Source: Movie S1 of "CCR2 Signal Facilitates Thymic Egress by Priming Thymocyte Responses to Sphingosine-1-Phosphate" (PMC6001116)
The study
The authors compare wild-type and Ccr2 knockout mice to ask whether CCR2 has a role in the export of mature T cells from the thymus, and film thymocytes in tissue and on coated dishes.

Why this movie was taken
To compare the movement of the most mature CD4 single-positive thymocytes (SP4: CD69−Qa-2+) of both genotypes side by side in tissue. Sorted cells were dye-labelled, mixed 1:1 and loaded onto a live 400 µm thymic slice 2–3 h before imaging. Red: CCR2+/+ cells; green: CCR2−/− cells (dyes TAMRA and CFSE, presumably in that order). The field is in the medulla. Slices came from mice with YFP in CD11c-expressing cells; whether YFP shows here is not stated. Two-photon imaging, 40–60 µm below the cut surface, single panel, one frame about every 20 s. The printed clock runs from 0 to 16 min 20 s (caption: 15 min). No scale bar; the methods give a 256 × 256 µm scan, not confirmed for this file.

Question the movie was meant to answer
How do mature CD4 thymocytes with and without CCR2 move within the thymic medulla, and do they differ in speed or in the area they cover?

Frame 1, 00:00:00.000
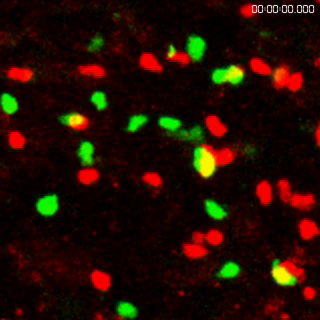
Mature CD4 thymocytes of both genotypes have settled within the same living medulla, so wild-type and CCR2-deficient cells face the same stroma and the same chemokine supply. These CD69−Qa-2+ cells are at the last stage before export. From other work, such cells crawl in an amoeboid way through a mesh of medullary epithelial cells and dendritic cells, with actin pushing the front and myosin contracting the rear. CCR7 ligands support this motility, and S1P receptor 1 directs exit into blood at perivascular sites. CCR2, a Gαi-coupled receptor for CCL2 and related chemokines, could add to the drive, and the mixed load tests whether a cell lacking it moves more slowly or covers less ground.

At time zero the cells are scattered singly and in small groups, intermingled by genotype, with more wild-type than knockout cells in view. Many cells of both genotypes are oval, and some are bent or tapered, which suggests polarised migration, while a few are rounder and may be pausing. Their long axes share no obvious direction. Where the two dyes coincide, cells may be touching or simply lie at different depths; dendritic-cell YFP could also contribute. Speed and direction cannot be judged yet.

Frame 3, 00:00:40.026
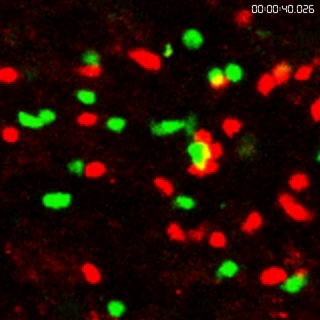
Mature CD4 thymocytes of both genotypes are crawling, so CCR2 is not required for basic motility here. A wild-type cell and a knockout cell near the middle each travel about one and a half cell lengths in 40 s, while another knockout cell nearby hardly moves. Neighbours head in different directions, which argues against tissue drift and fits individual searching rather than a shared gradient.

The moving knockout cell tapers at its trailing end, the shape expected when actin pushes the front and myosin draws in the rear. It seems to leave behind a small dye-positive speck, probably shed from that tail. A rounder knockout cell elongates as it begins to shift.

Several dye overlaps come apart as wild-type and knockout cells move away from each other, so those were separate cells, touching or at different depths, rather than dendritic-cell YFP. The central mixed cluster persists, perhaps on shared stroma. This interval is too short to compare the genotypes.

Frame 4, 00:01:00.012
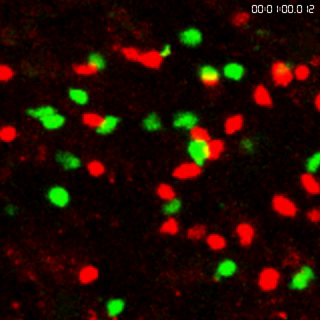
The central cluster is loosening, so its members were probably meeting in passing rather than bound together. The lowest wild-type cell slides away from the knockout cell, which stays and draws out a point toward it. Two other wild-type cells still overlap the knockout cell, in contact or at different depths. This weakens my suggestion of a lasting shared stromal hold. Elsewhere, a wild-type and a knockout cell converge until they overlap, and two wild-type neighbours separate.

Cells of both genotypes switch between shapes within 20 s. A round wild-type cell near the edge elongates as it advances, while an elongated knockout cell and two oval wild-type cells become rounder with little displacement. Amoeboid T cells often alternate runs and pauses this way as actin-driven polarity forms and collapses, although a cell turning in depth could also look rounder. A knockout cell dims as it travels, probably leaving the focal plane. Fast and nearly stationary cells occur in both genotypes, so no speed difference is evident yet.

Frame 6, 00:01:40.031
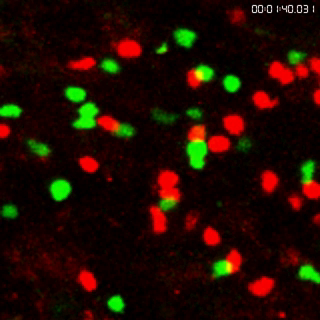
Mature thymocytes without CCR2 can sustain runs, so the knockout's basic ability to keep moving is intact over this interval. Two knockout cells that were side by side part in opposite directions, each travelling roughly one and a half cell lengths in 40 s, and a third covers a similar distance. Two wild-type cells keep pace, one on a steady path until it overlaps a nearly stationary knockout cell. Both genotypes also include almost immobile cells, so differences between individuals still outweigh any difference between genotypes.

A two-lobed wild-type profile near the top becomes one spindle and then a compact oval. It still covers about one and a half times the area of a typical single cell, and two separate wild-type cells lay here at time zero, so it is more likely two cells sliding over each other than one cell drawing in its rear. The central knockout cell stays put while its protrusion swells; its wild-type neighbours leave one by one, though one remains, supporting mostly passing encounters. Elsewhere, a wild-type and a knockout cell overlap almost completely, then separate within 20 s, probably sliding past at different depths.

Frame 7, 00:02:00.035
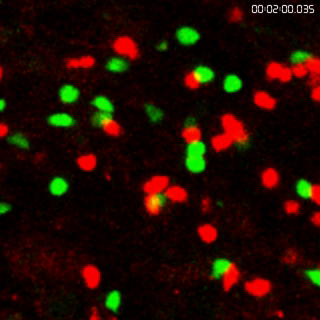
Mature thymocytes lacking CCR2 are among the fastest movers in this interval, so losing the receptor does not visibly slow them. Two touching knockout cells split apart: one runs about a body length away, stretched along its path, while the other goes the opposite way. A dimmer knockout cell slides back past a wild-type neighbour, and others run toward or out of the field edge. Many isolated wild-type cells barely shift, but one interval samples too few cells to rank the genotypes.

Wild-type cells are motile too: near the middle, three regroup around a dim knockout cell, one moving up to overlap it. They may share a stromal or dendritic contact, or simply be crossing paths.

The central knockout cell's "swollen protrusion" now matches its body in size across a narrow waist. My earlier reading is therefore uncertain: this may be a second cell, or one cell squeezing its body through a tight gap.

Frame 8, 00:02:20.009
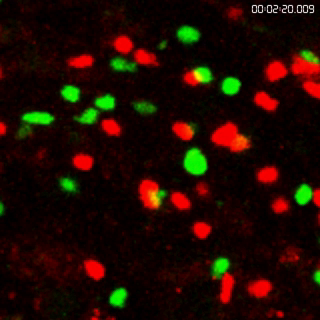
Wild-type cells also make quick runs in this interval, which balances the last one, when knockout cells stood out. A wild-type profile near the top resolves into two cells: one stays and rounds, while the other stretches and slides about a body length away. Lower down, a wild-type cell narrows into a rod as it leaves a knockout cell, perhaps squeezing through a tight gap in the stroma. An elongated knockout cell matches them, moving about one body length in 20 s, and another parts from a wild-type cell with a tapered end. Both genotypes also include cells that barely shift, so no ranking emerges.

The central knockout profile has lost its waist and become a broad body, clearly larger than most neighbours. Two knockout cells overlapping in depth now seem more likely than one squeezing cell, though fusion of the outlines leaves this open. The adjoining wild-type cell has moved off, further evidence that these contacts are brief.

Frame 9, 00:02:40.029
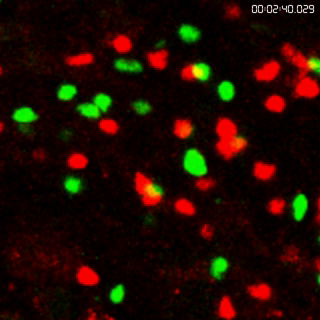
Wild-type and knockout cells again show the same crawling cycle. The wild-type cell that had narrowed to a rod continues away from its knockout neighbour by nearly a body length, now broad in front with a tapered tail. The stretched knockout cell near the opposite edge advances about half a length and shortens, also leaving a point behind. Both shapes fit an actin-filled front with the rear drawn in by myosin. The wild-type cell's widening could mean it has cleared a tight gap, though that is a guess.

Other cells change shape with little travel: one wild-type cell rounds up while its neighbour elongates, and a knockout cell lengthens as it shifts about half a body length.

The broad wild-type profile beside the large knockout body becomes two lobes, probably two cells sliding apart. The knockout body itself neither moves nor divides into two outlines, so its identity remains open. Two smaller knockout cells come into contact. Both genotypes still include movers and near-stationary cells, with no clear difference between them.

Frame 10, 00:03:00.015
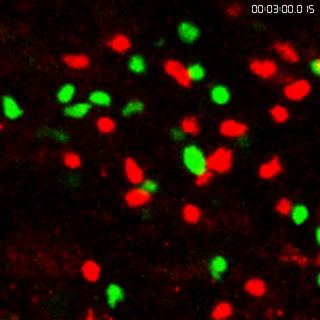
Mature thymocytes of both genotypes keep breaking and making brief contacts as they crawl. The two-lobed wild-type profile near the middle has separated into two cells, confirming my last reading. One shortens into a compact body as it slides against the large knockout cell, while the other flattens nearby. A second wild-type profile, further left, also splits in two, with a knockout cell still touching the pair. Two dim knockout cells slip out from under wild-type cells, so those overlaps were probably cells passing at slightly different depths.

Movement in depth matters too: an isolated knockout cell almost vanishes within 20 s and a small wild-type cell also disappears, most likely by crawling out of the imaged depth, so in-plane travel underestimates motility in both genotypes. A knockout cell near the edge moves over half a body length with a tapered rear, while another rounds up. The large knockout body still neither moves nor divides. No genotype difference is evident.

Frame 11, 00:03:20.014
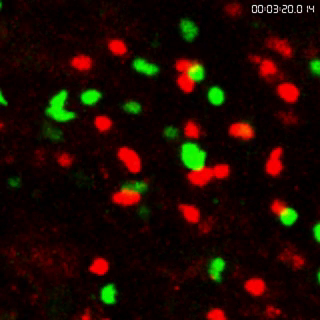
Mature thymocytes of both genotypes keep deforming as they crawl, which suits cells working through tight stromal gaps. A wild-type cell near the right edge draws out into an hourglass, probably one cell passing its nucleus through a constriction, though two overlapping cells would look alike. Another wild-type cell lengthens as it slides about half a body length away from a knockout neighbour. A knockout cell above them stretches as it shifts about as far, and one at the left edge has largely crawled out of view.

Contacts form as readily as they break: two knockout cells that were just apart now join outlines in a crescent, and two other knockout cells move over wild-type ones, touching or at different depths. Two wild-type cells dim, probably changing depth. The large knockout body stays put but gains a notched edge, slightly favouring two overlapping cells. Beside it the wild-type pair rearranges too much to tell which cell is which. Movement remains comparable between genotypes by eye.

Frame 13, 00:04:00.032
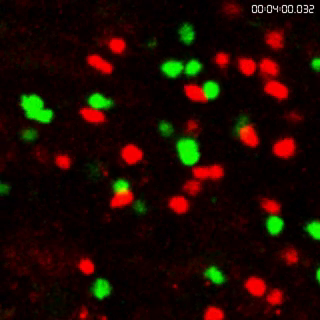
Mature thymocytes of both genotypes include sustained runners here. The quickest is probably a wild-type cell that slips out from beside a knockout cell and travels about two body lengths in 40 s. Its former wild-type neighbour slides on to touch another knockout cell. A knockout cell runs more than one body length until it nears a second, nearly stationary one. At the left, the joined knockout pair and a dimmer knockout cell shift the same way by about a body length. A nearby wild-type cell stays put, so this is not drift; a shared stromal path is only a guess.

The hourglass-shaped wild-type cell draws into one compact body as it advances, supporting a single cell squeezing through. The broad wild-type profile below the large knockout body resolves into two cells, and another wild-type–knockout overlap partly separates. The large body itself barely moves. Runs and pauses still occur in both genotypes, so no ranking emerges.

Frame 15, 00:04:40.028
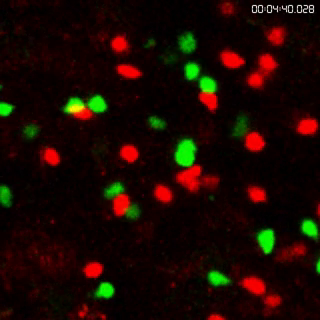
Mature thymocytes without CCR2 again sustain runs beside equally mobile wild-type cells. The joined knockout pair splits, and both keep heading for the nearer edge on separate tracks, one stretching into a spindle with a drawn-out rear and covering about two body lengths in 40 s. The dimmer knockout cell that had moved with them now stalls, which weakens my guess of a shared stromal path. Two wild-type cells elsewhere each travel roughly one and a half body lengths in different directions.

Contacts remain fluid. A wild-type cell slides around a nearly stationary knockout cell and tapers, probably as it works into a narrow space. A broad knockout profile touching another wild-type cell resolves into two cells, while three wild-type profiles below the large knockout body partly merge. That body stays put, now slightly pinched, which modestly favours two overlapping cells.

One knockout cell fades sharply within 20 s, probably by leaving the imaged depth, which would cut its track short. Runs and pauses still occur in both genotypes, with no clear difference by eye.

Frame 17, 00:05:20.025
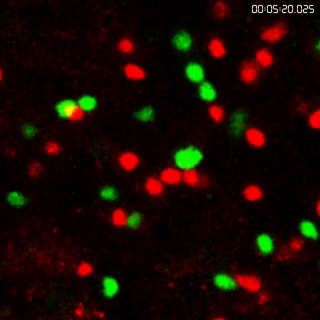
Most mature thymocytes of both genotypes move only modestly here, about a body length or less in 40 s. A wild-type cell that was pressed against a knockout cell contracts into a compact body and slides nearly a body length away, fitting retraction of its rear as the contact breaks. The knockout cell follows partway, then touches another knockout cell. Elsewhere, a wild-type cell turns as it crawls about a body length.

At the left, two knockout cells and an overlapping wild-type cell shift together by roughly half a body length while nearby cells do not, so this is not drift. They may share a stromal track or adhere briefly. The knockout runner near that edge has left the field, and another has entered.

A wild-type profile splits into a bright cell and a dimmer one, probably two cells separating. The large knockout body stays in place but changes from tall to round to broad within 40 s, consistent with two cells sliding over each other, though one deforming cell remains possible. No genotype difference is evident.

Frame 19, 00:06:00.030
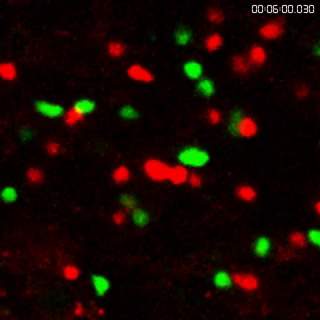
The three-cell group at the left is breaking up: one knockout thymocyte stretches into a curved rod and slides about a body length away, while the other stays against the wild-type cell. Their joint movement therefore probably reflected a brief association or crossing paths, not lasting adhesion.

Wild-type cells are similarly active. The row beneath the large knockout body shifts sideways and partly merges in outline, while that body lengthens slightly the opposite way and contact loosens. The body's smooth single outline does not settle whether it is one cell or two. Another wild-type cell rounds up as it meets a dim, nearly stationary knockout cell, possibly pausing there or passing at another depth.

A knockout cell dims as it crawls toward a knockout neighbour, and the adjacent wild-type cell shrinks and fades, probably by changing depth. Several cells make small shifts the same way, so slight tissue drift may contribute, but it cannot explain the longer or opposing moves. Neither genotype clearly outpaces the other.

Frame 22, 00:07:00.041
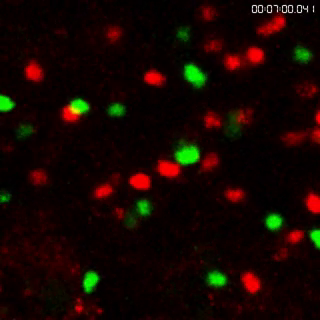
Runs of similar pace appear in both genotypes. At the left, a knockout spindle covers well over one body length in 40 s, reaching the field edge, while a nearby wild-type cell moves inward over a similar time, then rounds and nearly stops. Their opposite directions rule out drift as the cause.

The merged wild-type profile bends into a crescent and resolves into two cells. A dimmer wild-type cell slides past the large knockout body and emerges on its far side. That body becomes more compact and shows a fainter shoulder, favouring a second cell at another depth.

The wild-type–knockout pair at the left overlaps almost completely, then partly separates but stays together. That weakens my "not lasting adhesion" reading, though contact remains unproven. Two knockout neighbours merge in outline, probably by overlapping.

The wild-type cell beside a dim knockout cell fades sharply, and another near the lower edge disappears, probably by changing depth, which shortens their tracks. Neither genotype stands out by eye.

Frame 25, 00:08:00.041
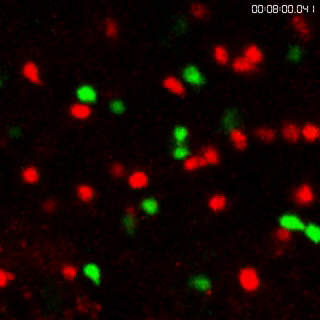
Wild-type thymocytes make most of the longer in-plane moves this minute. One slides about one and a half body lengths past the dim knockout cell, another passes beneath the large knockout body to touch a wild-type neighbour, and a dim one moves inward from the right. Most knockout cells move about a body length or less, but several dim or leave, probably by changing depth or crossing the edge, so this does not establish a genotype difference.

The large knockout body finally resolves into two similar, smaller profiles joined by a narrow bridge. The faint shoulder brightened and moved out over 40 s, best fitting two cells that had overlapped in depth; a stretched or dividing cell is less likely.

A round knockout cell at lower right elongates as it advances, then tapers toward a knockout neighbour and touches it. The wild-type–knockout pair at the left loses its overlap but stays adjacent, compatible with continued contact. A wild-type cell appears near the lower left within 20 s, probably rising into the imaged depth.

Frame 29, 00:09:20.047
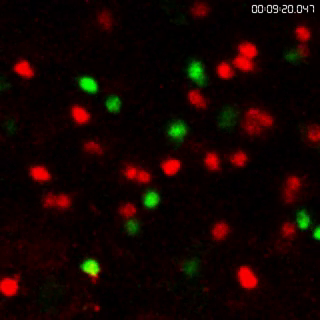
Wild-type thymocytes again make most of the longer moves, with runs and stalls alternating. One cell travels about one and a half body lengths, mostly in the first 40 s, then nearly stops. Another creeps along a knockout cell, then pulls clear in the last 20 s. Most knockout cells shift less than a body length, though one dim knockout cell moves nearly that far. This second interval hints at a difference, but few knockout cells are in view and movement in depth is hidden.

The central knockout dumbbell does not stay divided: its lower lobe fades within 20 s, leaving one rounded body by 40 s. My two-cell reading is therefore less secure, since one cell retracting a lobe fits as well as a second cell sliding out of depth.

At lower left, a wild-type cell meets a knockout cell, overlaps it and begins to emerge on its far side, probably squeezing past above or below. The lasting wild-type–knockout pair at the left finally separates, so any adhesion was temporary.

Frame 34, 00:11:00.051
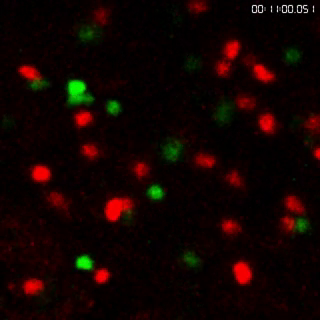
Mature thymocytes without CCR2 can also run fast. From about 10:00 to 11:00 a knockout cell enters from the left and travels roughly one body length every 20 s, becoming flattened with pointed ends before it slides against or beneath a slower knockout neighbour. A dimmer knockout cell follows part of the same course and reaches a wild-type cell, perhaps along a shared stromal route. The run weakens the wild-type advantage hinted at in my last two notes.

Wild-type cells keep searching too. One crosses a nearly stationary knockout cell, covering about two and a half body lengths in 100 s. Another draws out of the central cluster with a narrow leading extension, then becomes compact, as expected when the rear catches up with an actin-driven front.

At lower left, the wild-type cell clears the knockout cell, which is briefly indented into a crescent, then rounds up. That favours close sliding contact. Two central knockout cells dim, probably by changing depth, so their full movement is hidden.

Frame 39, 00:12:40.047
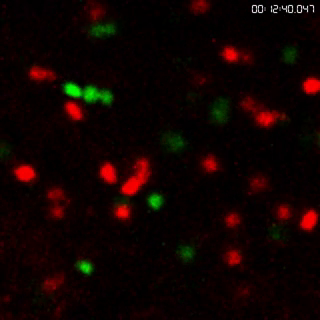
The fast knockout thymocyte ends its run by stalling. It pulls clear of the slower knockout cell in one burst of about a body length in 20 s, meets a second knockout neighbour and then barely moves for 80 s, leaving three in a row. Contact or shared stroma might hold it there, or its actin-driven polarity may simply have collapsed.

Wild-type cells make most of the longer moves. One near the right edge runs nearly three body lengths in 100 s. Near the middle, another brightens as it crawls, probably entering the imaged depth, while a third leaves its cluster after a 40 s pause and joins another wild-type cell. Most knockout cells shift little, although one passes a wild-type pair and reappears dimmer beyond. The possible wild-type advantage returns, but few knockout cells are visible.

At lower left, the wild-type cell disappears within 20 s, probably into another depth, yet its knockout neighbour keeps changing from notched to narrow to compact almost in place. The earlier indentation is therefore weaker evidence for contact.

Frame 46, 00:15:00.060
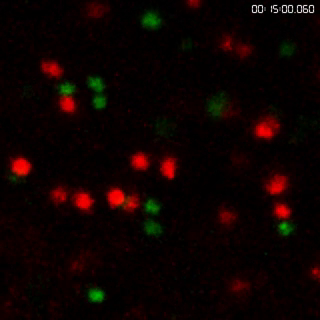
Mature thymocytes without CCR2 supply several of the longest runs here, which weakens the wild-type advantage I suggested earlier. A knockout cell near the top starts stretched and two-lobed, travels over two body lengths in about 100 s, then becomes compact and stalls. Another knockout cell crawls about two lengths to a nearly stationary knockout neighbour. The lower-left knockout cell, previously turning in place, now advances over one length.

Wild-type cells also run and pause. One sends a thin point toward a wild-type neighbour, then moves that way and stops beside it, so the point was probably an actin-driven leading protrusion. Two joined wild-type cells separate, and another fades as it travels, probably leaving the imaged depth.

The row of three knockout cells loses only one member. The former runner and the neighbour it stalled against turn about each other but remain about one body length apart, so this association has lasted over three minutes, by contact, shared stroma or simple stalling. The member that leaves was probably half of the wild-type–knockout pair that had parted by 9:20. It meets that wild-type cell again, overlaps it at about 14:00, and by 14:40 lies on the side it came from but still beside it. Dye overlap cannot prove contact, but these two seem to share a small territory.

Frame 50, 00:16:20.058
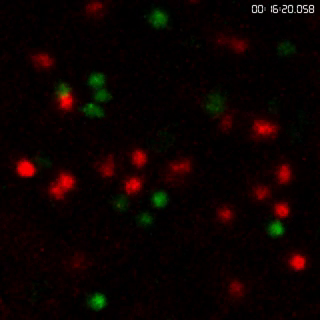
Mature thymocytes of both genotypes end the movie still switching between bursts and pauses. The clearest knockout run is at upper left: a dim cell appears beside a wild-type cell at 15:40, emerges on its far side as a narrow wedge 20 s later, then broadens beside two knockout neighbours. This probably represents one cell squeezing above or below the wild-type cell, covering about two body lengths in 40 s. A fainter knockout cell likewise passes another wild-type cell.

A central wild-type cell nearly pauses for 40 s, then stretches and moves about a body length in 20 s before slowing and dimming, probably leaving the imaged depth. Its departure exposes a dim knockout cell. At right, an elongated wild-type profile resolves into two cells, while two others join.

CCR2 is therefore dispensable for crawling and fast runs within the medulla. Neither genotype consistently outpaces the other by eye, but a modest difference in average speed or area covered would require three-dimensional tracking of many cells.

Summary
Mature CD4 thymocytes crawl through the medulla in short bursts separated by pauses, changing shape as they go. This fits actin pushing the front and myosin drawing in the rear, though neither protein is labelled. From other work, such searching brings cells past stromal and dendritic cells and eventually to exit vessels; no exit is visible here.

Both genotypes moved by 0:40, each including runners and near-stationary cells. Neighbours often travelled in opposite directions, so no shared gradient was evident. Encounters were mostly brief, with exceptions. One wild-type–knockout pair touched from about 4:00, parted by 9:20 without going far, and probably met again from about 13:00 to the end. Two knockout cells stayed about a body length apart from 11:20 onward.

Knockout cells made fast runs around 2:00, 4:40, 10:00–11:00, 13:00–15:00 and 16:00. Wild-type cells made most of the longer moves between 8:00 and 12:20. Cells of both genotypes moved about a quarter less per frame in the last five minutes than in the first five, which could reflect light damage, a fading slice, or faster cells leaving the imaged depth. Both dyes faded steadily: tissue background fell by about two thirds, and the brightly labelled area fell about threefold for wild-type but about ninefold for knockout. The smooth background loss suggests bleaching, besides cells changing depth.

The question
The movie answers the question partly. It shows that CCR2 is not required for crawling: knockout cells run one to two body lengths within 40 s (4:40, 10:00–11:00, 16:00). Tracked in the plane with drift removed, both genotypes average about 0.6 body lengths per minute. The knockout mean is 0.93 of wild-type (95% interval 0.80–1.11), so a speed deficit much above one fifth is unlikely in this slice, but a smaller one is not excluded. Knockout speed was lower from 8:00 to 12:20 (ratio 0.74, 0.57–0.96) and not thereafter (1.10, 0.78–1.52); one such window among several is weak evidence. Median displacement over 100 s was also lower for knockout cells (ratio 0.75, 0.57–1.08), as was area covered in 3 min, but neither difference is secure.

Fewer knockout cells were visible and their dye faded more, which shortens their tracks. The tissue drifted slowly in one direction throughout, by nearly two body lengths in total. Dye assignment is presumed and only one slice is shown. Three-dimensional tracks from several slices, with dyes swapped, could detect a modest difference. CCR7 offers a comparison: its loss does slow mature CD4 thymocytes in medullary slices [PMC10325719].

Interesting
1. Cells of both genotypes tend to be longer when they move fast and rounder when they stall (median length-to-width ratio 1.4–1.5 against 1.2), although the link is loose. Speed may therefore reflect how often polarity forms and collapses. I am fairly sure of the pattern, not its cause. An F-actin reporter with ROCK or Gαi inhibition would test it.

2. A large knockout profile, about twice the area of its neighbours from the start until about 6:20, barely moved relative to the tissue, then became a dumbbell at 8:00; one lobe faded soon after. It could be two overlapping cells, a held pair, or one deforming cell. Two cells seem likeliest, with low to moderate confidence, because a very bright cell also looks larger. Finer depth sampling with nuclear and membrane labels would decide.

3. A broad, dim profile read as knockout stayed in one place from 4:00 to the end, moving only as far as the tissue drifted, while several wild-type cells passed or paused beside it (4:00, 6:00–8:00, 10:00–10:40, 15:00–16:20). It may be an out-of-focus, stalled knockout cell or a YFP-positive dendritic cell that thymocytes visit. Twelve minutes without crawling favours a resident cell, but I am unsure. Spectral separation of CFSE from YFP, or imaging in a YFP-negative slice, would tell.

